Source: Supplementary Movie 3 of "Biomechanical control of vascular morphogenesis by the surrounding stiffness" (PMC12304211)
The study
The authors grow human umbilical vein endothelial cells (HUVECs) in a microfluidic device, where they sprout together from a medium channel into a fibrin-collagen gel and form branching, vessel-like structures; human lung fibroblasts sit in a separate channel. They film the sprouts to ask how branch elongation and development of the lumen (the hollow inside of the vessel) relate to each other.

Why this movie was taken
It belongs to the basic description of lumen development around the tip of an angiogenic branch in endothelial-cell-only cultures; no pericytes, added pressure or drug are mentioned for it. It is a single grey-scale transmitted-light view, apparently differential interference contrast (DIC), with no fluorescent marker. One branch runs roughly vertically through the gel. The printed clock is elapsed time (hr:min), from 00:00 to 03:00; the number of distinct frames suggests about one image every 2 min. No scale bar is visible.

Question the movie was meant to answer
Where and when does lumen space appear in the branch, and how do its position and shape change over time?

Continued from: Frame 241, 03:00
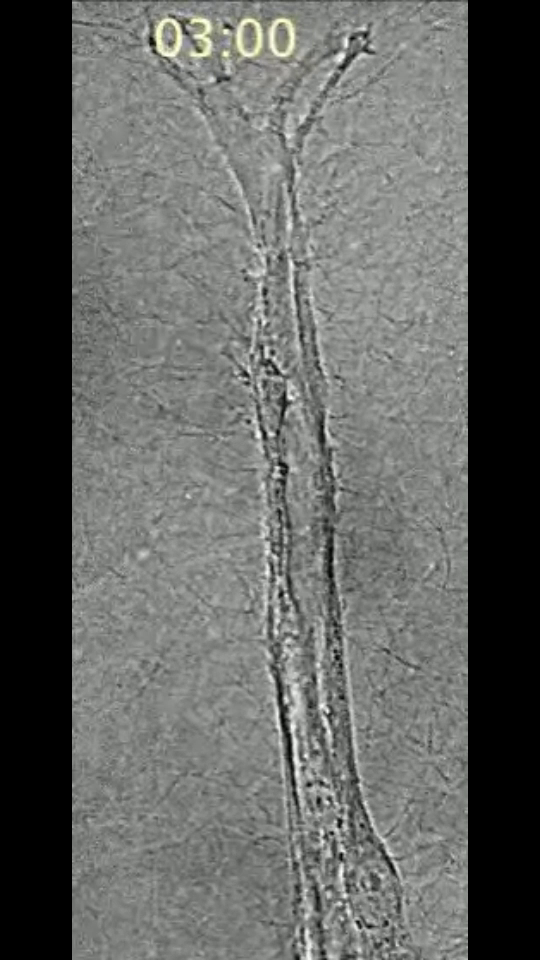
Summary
HUVECs in this branch divide the work: front cells pull on and probe the fibrin-collagen gel, while joined stalk cells form walls that can separate around a lumen. At 00:00 the branch is a compact cord with a fine line along the stalk and no clear cavity near the tip. Small clear pockets appear behind the tip by 00:14, become ovals between 00:24 and 00:40, and merge into a strip at 00:52, while the long leading process withdraws completely (about 00:10 to 00:42) and the dense front slips back. The strip widens into a cavity by about 01:04. It meets the stalk cleft, which has sharpened since about 00:42, and widening then passes rearward, reaching the lower stalk by about 01:38. The mid-stalk clear strip ends nearly half as wide again, as the flank wall moves outward and thins, then holds steady. Fluid entry, membrane separation and actomyosin contraction probably contribute, but none was measured. Meanwhile the flank cell extends a broad arm (02:04) and withdraws it, and the opposite cell appears to spread a forked tip by 03:00. The cavity persists without following that tip.

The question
The movie answers this largely. New lumen-like space first appears as local pockets just behind the tip (00:14 to 00:40), rather than visibly advancing from the base. The pockets narrow and merge around 00:52, widen by 01:04, and by about 01:22 probably join a narrow cleft already running through the stalk. The forward stalk widens first (about 01:02) and the lower stalk last (about 01:38), so opening spreads from tip toward base. This agrees with the authors' caption, which describes a large vacuole-like structure that emerges around the tip and then connects with what lies behind. At 03:00 the space remains, slightly narrowed beside the flank cell's shoulder. Its front stays behind the tip as leading processes come and go. Position and shape are fairly clear, but identity is not: without junctional, apical or fluid markers, a vacuole inside one cell, an intercellular lumen, gel or thin cytoplasm cannot be told apart. Continuity with the base, which stays granular, and front closure are unproven.

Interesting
First, the tip may change hands: the flank cell withdraws its arm (02:10 to 02:50) as the opposite cell spreads forward (02:50 to 03:00). This could be tip-cell competition. Confidence is moderate, because cell borders are unlabelled; mosaic membrane labels with Notch or VEGF-receptor perturbation would test it.

Second, the stalk swells as its clear strip opens: the flank wall both shifts outward and thins between about 00:40 and 01:40. Luminal fluid may push and flatten the cell, or the cell may thin and pull away to make room. The association is clear, the direction of cause is not. Labelling membrane, nuclei and podocalyxin, then altering pressure or myosin activity, could separate them.

Third, a cell moves up from behind near the base. A nucleus-like outline with a dark central body is visible from about 00:18, travels forward by roughly one branch width with the wall bulging outward around it, and stops at about 01:06, staying nearly in place to 03:00. It stops as the stalk ahead begins to widen. Confidence in the arrival and halt is high, but one example cannot show that the opening space stopped it; tracking labelled nuclei in many branches while blocking or forcing lumen widening would test this.

